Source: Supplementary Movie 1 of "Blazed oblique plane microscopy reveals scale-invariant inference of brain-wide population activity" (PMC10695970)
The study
The authors build a single-objective light-sheet microscope (blazed oblique plane microscopy) and use it to image neurons in the brain of adult Danionella cerebrum, a tiny transparent fish with no skull over the top of its brain. They compare single-cell signals with signals averaged over larger volumes.

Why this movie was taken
It is the basic demonstration of the recording. A live adult male, held in agarose with its gill covers free to move, expresses the calcium sensor GCaMP6s in neuronal nuclei (elavl3:H2B-GCaMP6s, tyr-/-; grey scale, brighter when calcium rises; sensor decay about 4 s). No stimulus is described. The views are maximum intensity projections along three orthogonal axes: apparently from above (top left), from the side (bottom) and end-on (right). Volumes were recorded at 1 Hz. The printed clock, read as min:s, runs from 02:00 to 39:44, so playback is sped up. The scale bar is unlabelled, probably 500 µm as in the matching figure. Some animal movement may remain.

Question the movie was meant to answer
What does the nuclear calcium signal look like across the brain over time, and where and when does it change?

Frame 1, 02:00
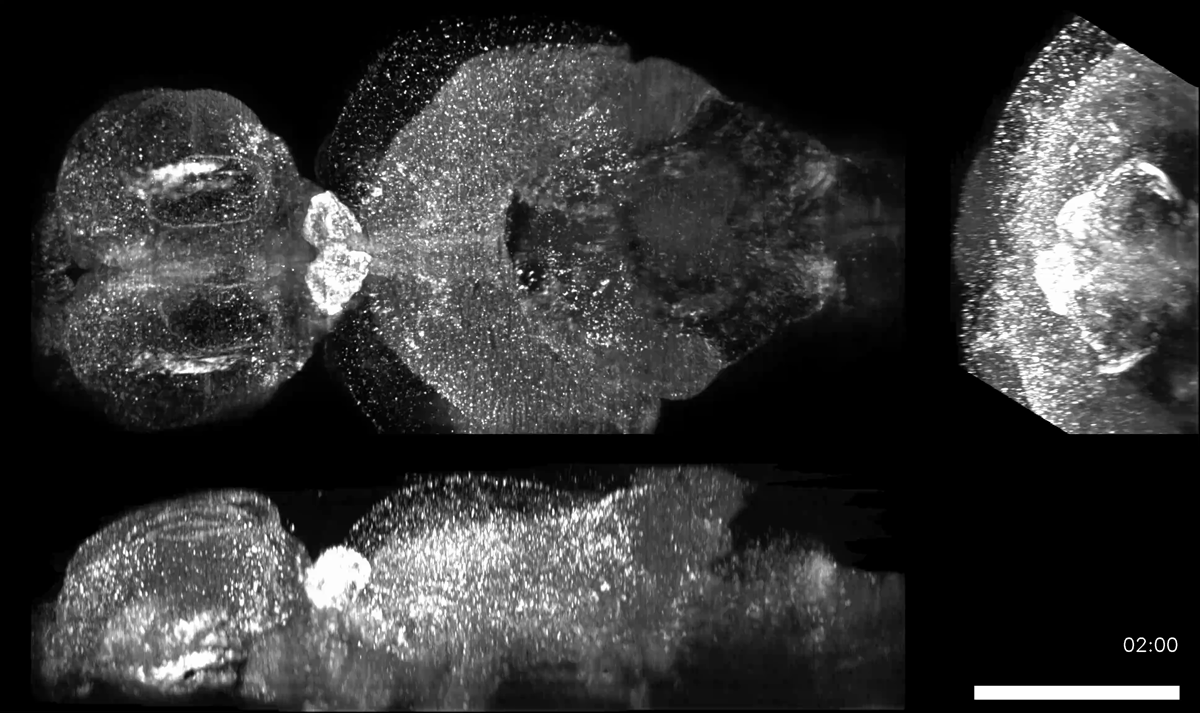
The brain of a living adult Danionella is being recorded while its gill covers stay free so that it can breathe. From front to back lie the paired telencephalic hemispheres, the two compact habenulae at the midline, the broad optic tectum, and then the cerebellum and hindbrain. These regions handle, broadly, learning and internal state, forebrain-to-midbrain relay, vision, and motor control.

When a neuron fires, calcium enters through voltage-gated channels and reaches the nucleus, where H2B-GCaMP6s brightens. With a decay of about 4 s, the sensor smooths bursts into slow rises and does not resolve single spikes. Without a described stimulus, the recording probes mainly spontaneous activity, and asks which cells change and whether neighbours change together.

At this moment many nuclei stand out as separate points in the telencephalon and tectum. Neuropil should look dark because axons and dendrites lack the sensor, which probably explains the dim telencephalic cores and the sparsely dotted outer tectal rim. The habenulae and deep telencephalic bands are brightest, but dense packing of nuclei, strong expression and projection through depth could produce this as readily as high calcium. One frame gives only this baseline; activity must be judged from change.

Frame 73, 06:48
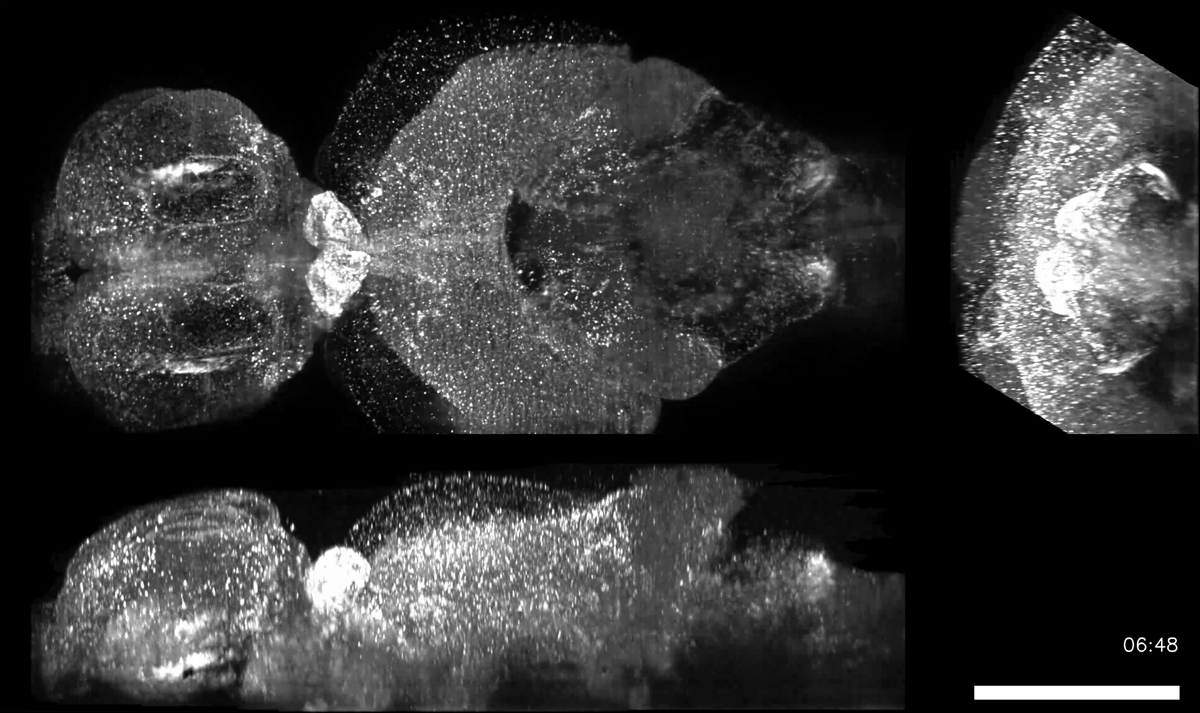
Neurons across the brain keep changing their calcium level individually, without a brain-wide wave, but a small midbrain group fires together twice. In the telencephalon, scattered nuclei brighten and fade while close neighbours do not, so many separate firing episodes probably reflect ongoing local circuit activity.

At 05:12 to 05:20 a patch at the midline of the front tectum lights up together with one lateral stretch of the deeper tectal cell layer, on one side only. Both gain about a quarter at their peak and are gone within some 12 s; a weaker repeat comes at 06:40. The outlines hold, so these are calcium rises. The midline cells may belong to the torus longitudinalis, which is reciprocally connected with the tectum and in other fish responds to dimming and eye movements (PMC7082427). A glimpsed visual change or an eye movement is a guess.

The caudal hindbrain nuclei on both sides are brighter than at 02:00, by about a quarter, but the level rises and falls along the way. Motor or breathing-related activity is one guess.

The habenulae and deep telencephalic bands stay bright but are slightly dimmer, from lower activity or bleaching.

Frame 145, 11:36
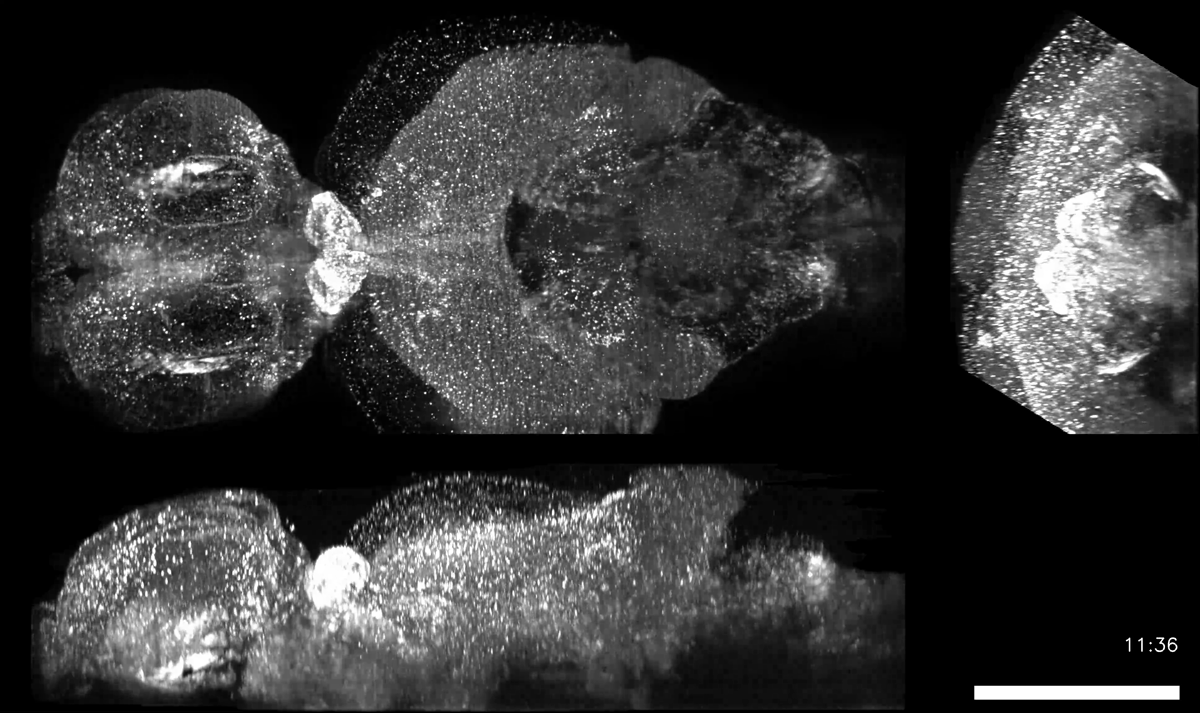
Telencephalic neurons now take part in two brief coordinated events on top of their individual changes. From 09:00 to 09:08 nuclei brighten through both hemispheres, with the frontal pole strongest at 09:04, while the deep midline before the habenulae rises by about a fifth and the hindbrain margins and probable cerebellum join in. All are back near baseline by about 09:16. A similar rise builds from 11:08 to 11:20, again in telencephalon and deep midline.

Both coincide with slight shifts of the brain, around 08:56 to 09:04 and at 11:16, so the fish probably twitched. The outlines recover while many nuclei are still bright, so displacement alone cannot explain the rises; shared arousal or motor-related drive is a guess.

The habenulae respond in two opposite ways: cells in a central part of each brighten slightly, while those of the outer rim dim by about a tenth, then recover. Two populations with opposed inputs could do this.

Between the events the telencephalon is sparser, around 10:00 to 10:48. By 11:36 its signal is past the 11:20 peak, whereas nuclei along the hindbrain margins and in the caudal hindbrain are at their brightest, on both sides. This later hindbrain rise may be motor or breathing-related.

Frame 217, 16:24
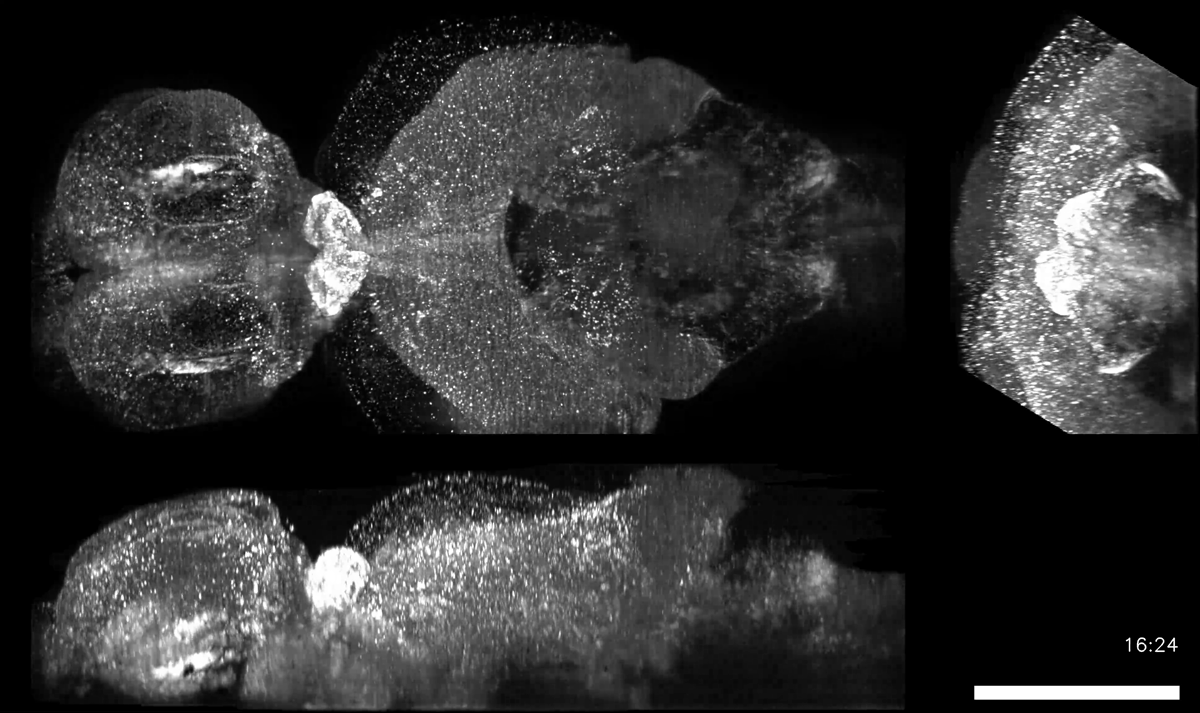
A brief, coordinated rise in calcium interrupts an otherwise quieter interval, this time with the brain outlines steady. After the 11:36 state fades, telencephalic nuclei brighten together in both hemispheres at 13:12, by about a third at the front, and a midline patch just in front of and below the habenulae rises with them by nearly 40%. Nuclei in the hindbrain margins and probable cerebellum join in. The side and end-on views place the patch deep, so it is probably diencephalic. Almost all of this is gone by about 13:32. Shared arousal or neuromodulatory drive could recruit these regions; which leads is unresolved.

A weaker, shorter copy appears at 15:00, and at 16:20 the telencephalon and its ventral midline rise alone for one sample. Such events therefore recur, in different strengths and extents.

The habenulae are not passive: at 13:12 to 13:20 their outer rim dims by up to about 17% while a central part brightens, and the rim recovers within half a minute. Without visible movement this is unlikely to be displacement, and inhibition of rim cells is one guess.

By 16:24 the telencephalon is sparse again. The hindbrain margins are dimmer than at 11:36, and bright nuclei have largely left the probable cerebellum.

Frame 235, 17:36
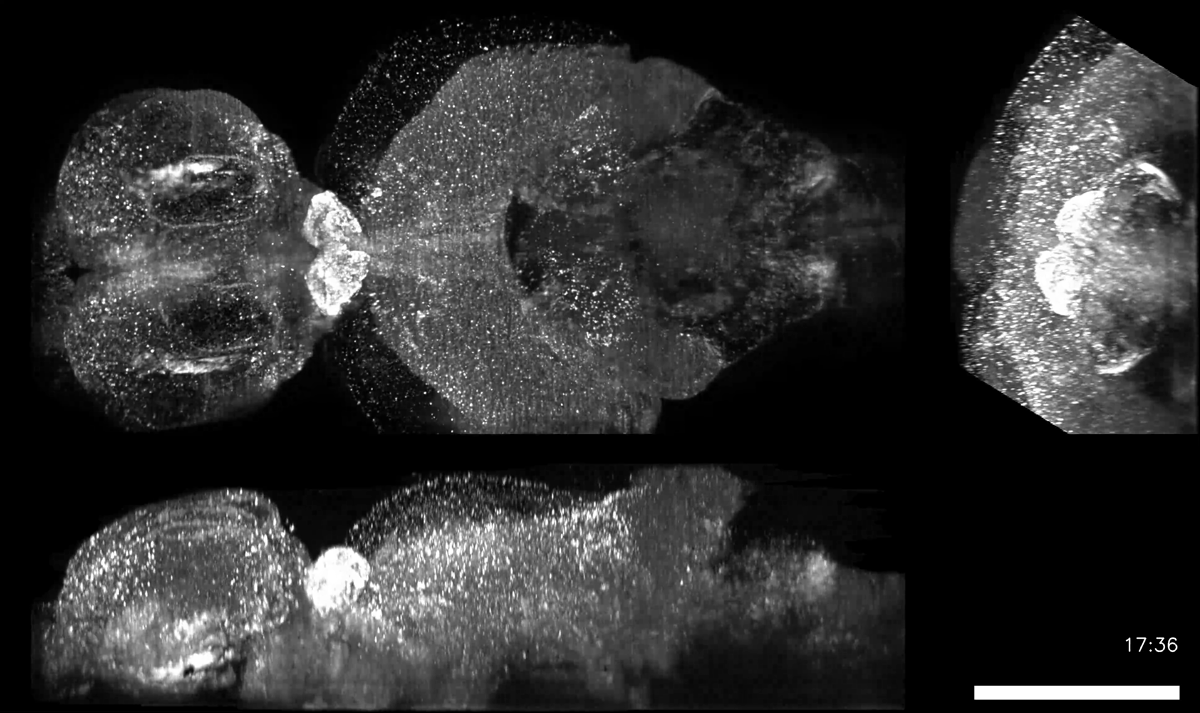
Activity in the telencephalon now shifts between local groups of neurons, with no repeat of the joint telencephalic and deep midline rise seen at 13:12. From about 16:48 to 17:00, more nuclei brighten toward the front of the telencephalon, alongside others already bright at its rear. The anterior group thins by 17:12. Around 17:24 nuclei in the posterior band, reaching down into its deeper part, stand out most, and by 17:36 anterior nuclei are bright again while the posterior band has partly faded.

With sensor decay near 4 s, little signal from one burst should survive 12 s, so cells bright in successive samples have probably kept firing. The alternation suggests partly independent local circuits, perhaps pallial subregions, though samples this far apart cannot establish a travelling sequence. Stable brain outlines argue against movement as the main cause.

The tectum, habenulae and hindbrain show no comparable regional change, so this fluctuation is largely telencephalic, not a brain-wide change of state.

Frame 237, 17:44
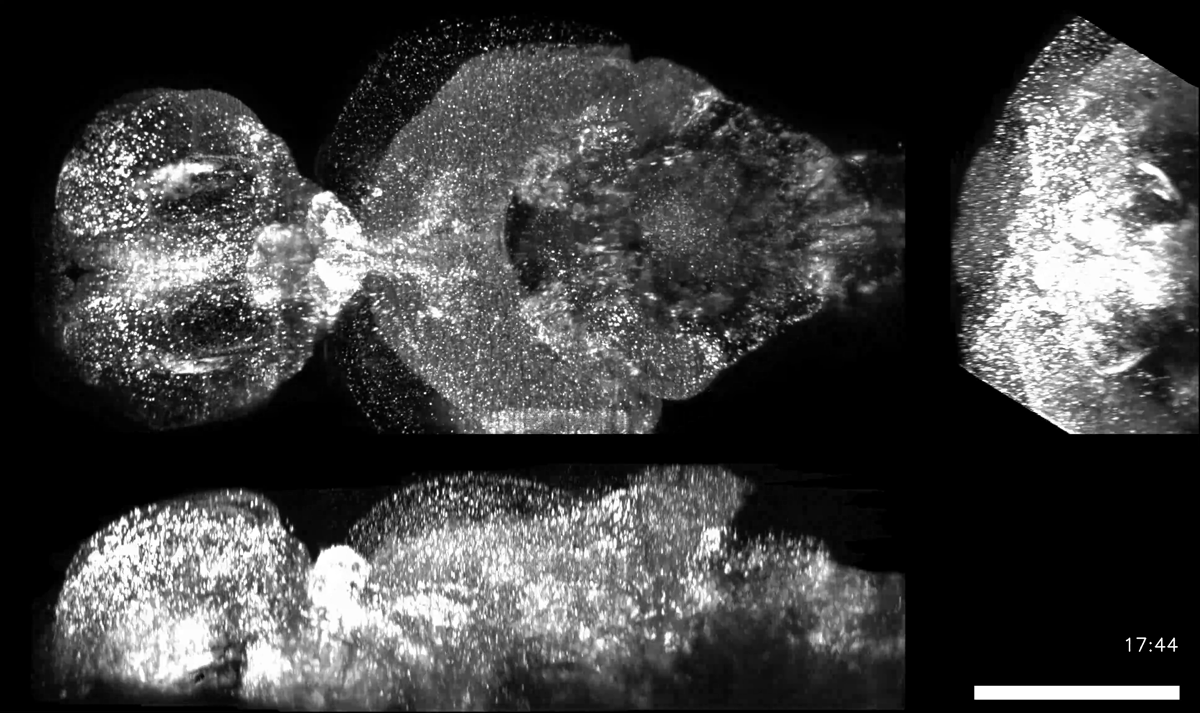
Neurons across much of the brain are now recruited into one large calcium event, far broader than the 13:12 burst, and it coincides with a movement. At 17:40 nuclei on one side are drawn into curved streaks, so the fish probably twitched or struggled while that volume was being scanned. In the same volume, the deep midline patch by the habenulae is already up about 40% and midbrain cells behind it about 30%, while anterior telencephalic nuclei have risen far less.

By 17:44 most outlines are back in place, though one tectal margin at the edge of the recorded field stays altered, so the fish has probably not fully returned to its earlier posture. Nuclei light up densely through both telencephalic hemispheres, up nearly 80% at the front, and in the deep diencephalon and midbrain, the probable cerebellum and the hindbrain. So many populations cannot be lit by displacement. Nuclei of the outer tectal rim hardly change, so recruitment is selective. The habenulae split: a central part brightens by about a quarter while the outer rim dims by about an eighth.

This order suggests deep midline cells lead, perhaps through arousal or neuromodulatory drive, with movement feedback adding to it. Slow nuclear calcium could exaggerate the delay, and samples 4 s apart cannot show whether activity or movement came first. The 13:12 burst may have been a weaker version.

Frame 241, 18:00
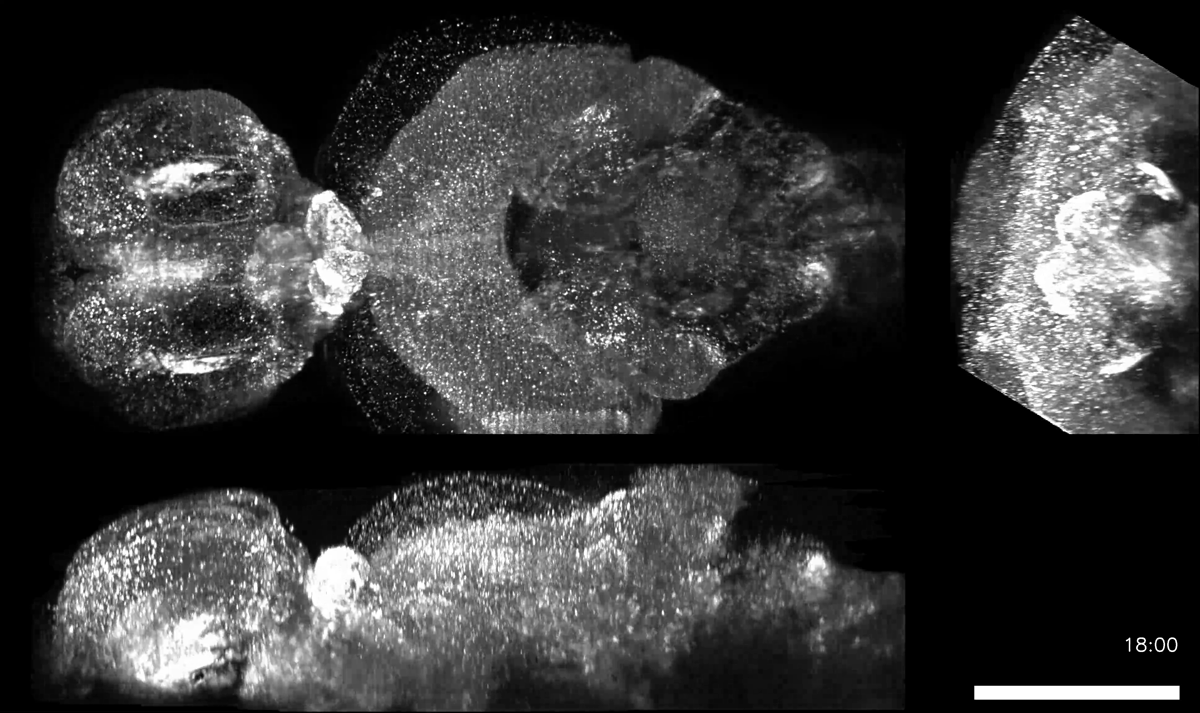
The large event is now ending, and regions leave it at different rates. Midbrain cells deep behind the habenulae fade first, losing about two thirds of their rise by 17:52. The diencephalic patch before the habenulae behaves differently: it peaks at 17:48, about twice its earlier level, and is still up by half at 18:00. Telencephalic nuclei are densest at 17:44 to 17:48, then thin out from the rear, leaving an anterior group that is still fading at 18:00.

With sensor decay near 4 s, the midbrain cells probably stopped firing strongly within seconds, whereas the diencephalic and telencephalic cells kept firing, perhaps by exciting one another. Slower clearance of nuclear calcium could also contribute.

Some populations hold on. The deep telencephalic bands brighten until about 17:52 and stay bright, up by half on one side. The caudal hindbrain groups rose with the event on both sides and remain about a quarter up. A patch of cells below the tectal surface peaks only around 17:48 to 17:52, which may be late recruitment.

In the habenulae the outer rim stays dimmed and the central part bright, consistent with opposed populations. One tectal margin remains displaced, but nuclei elsewhere are in register, so these time courses are not displacement.

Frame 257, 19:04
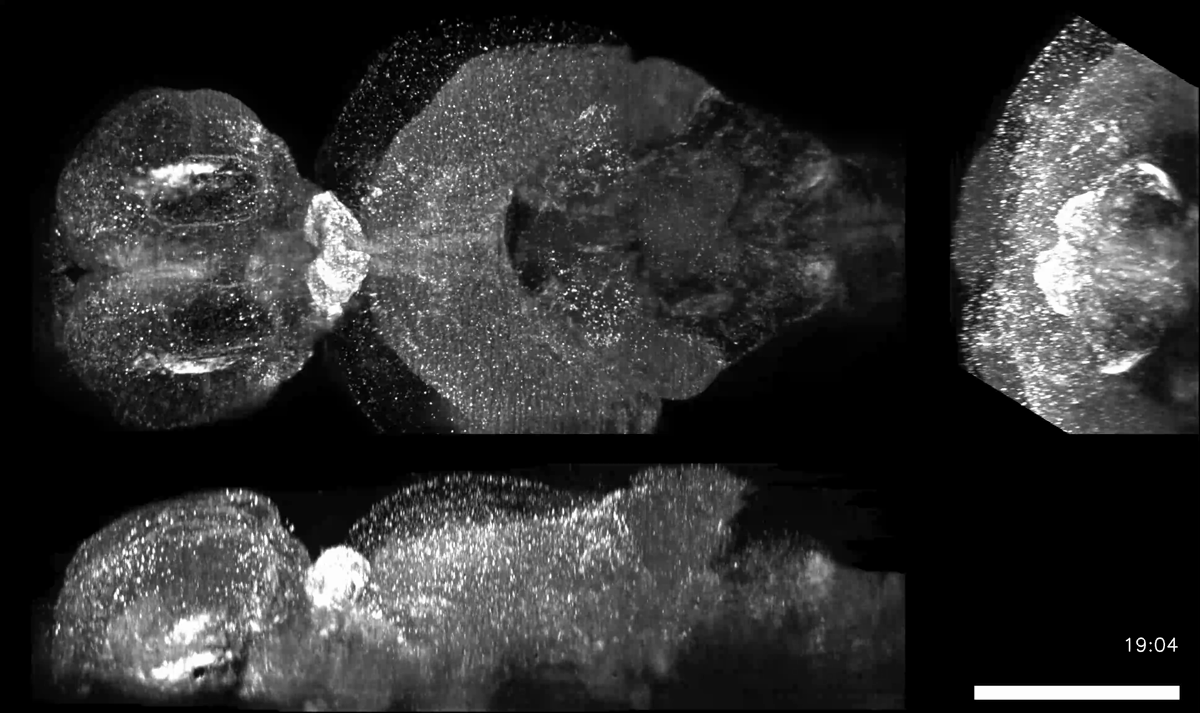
A second, smaller coordinated rise follows the large event before much of the brain quiets. The anterior telencephalon and the deep midline sink gradually until 18:40. At 18:44 nuclei brighten again in the anterior telencephalon, in the deep diencephalon below and before the habenulae, and in the midbrain and hindbrain. The deep midbrain is past its peak by 18:48, when the anterior telencephalon peaks; the diencephalic patch declines slowly, and all are low by about 19:04.

At the same moment the tectal margin, displaced since 17:44, snaps back to its earlier place. The fish therefore probably moved again, and the rise is better read as a second movement-linked event than as a spontaneous echo, though lingering excitability could have made the brain more responsive. The habenular split recurs: the central part brightens, then the rim dims by about 14% at 18:48 and begins to recover.

The caudal hindbrain groups, raised since 17:40, do the opposite of their first response: they drop sharply from 18:44 to 18:52, to below their level before the event. That is faster than a gradual run-down and may mean they were inhibited, or that the posture change ended what was driving them. The outer tectal rim changes little.

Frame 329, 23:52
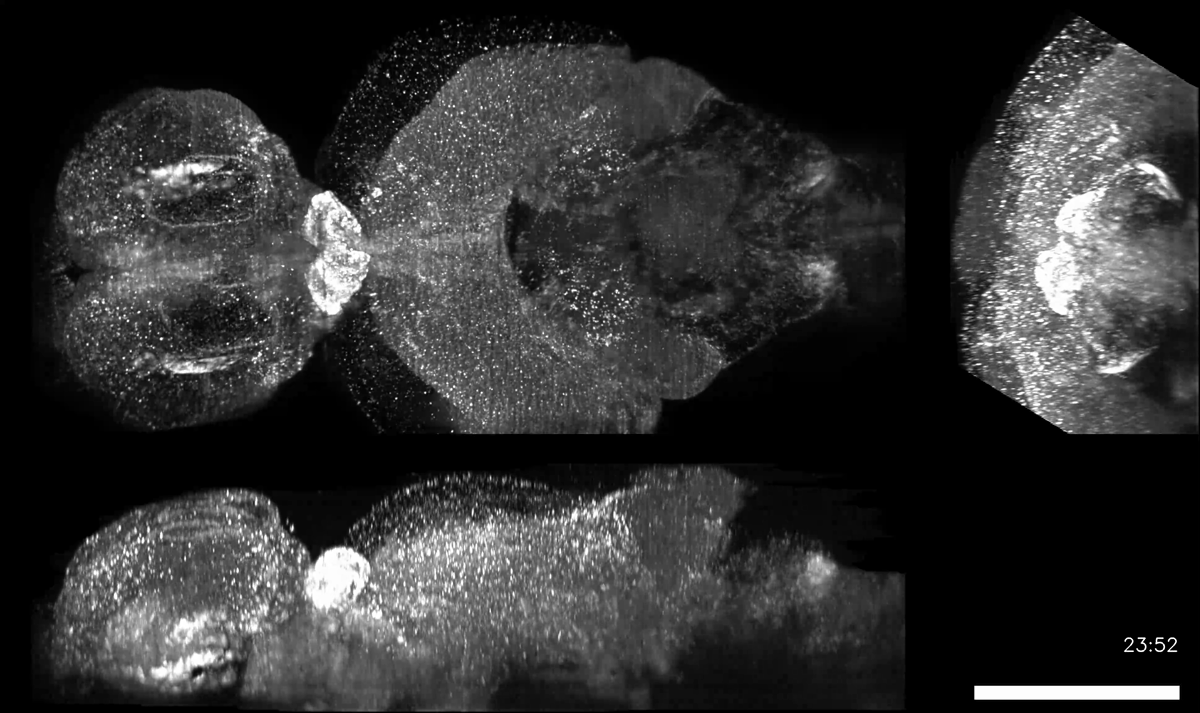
The telencephalon becomes active again with only a weak deep midline rise, then returns to changing local patterns. At 19:52 nuclei in both hemispheres are bright at the front and in the posterior band around the dim core, and the deep midline rises by about a tenth for two samples. This is far weaker than at 13:12 or 17:44, so telencephalic circuits may largely sustain or restart activity themselves, perhaps with a little shared drive.

By 20:40 many nuclei have faded. From about 21:20 the posterior telencephalon brightens again, and the probable cerebellum and hindbrain join it: the cerebellar signal gains about a quarter and takes more than half a minute to settle, outlasting the telencephalon. The tectum barely changes and the outlines hold, so this is a regional rise of forebrain with cerebellum and hindbrain, unlike the movement-linked events. Small motor or breathing-related activity is a guess.

The front is sparser by 22:16, and scattered nuclei are bright at both ends at 23:52. The caudal hindbrain groups have recovered from their 19:04 low by 20:40, are brightest around 21:30 to 22:00, and keep fluctuating. The habenulae and outer tectal rim show no clear regional event.

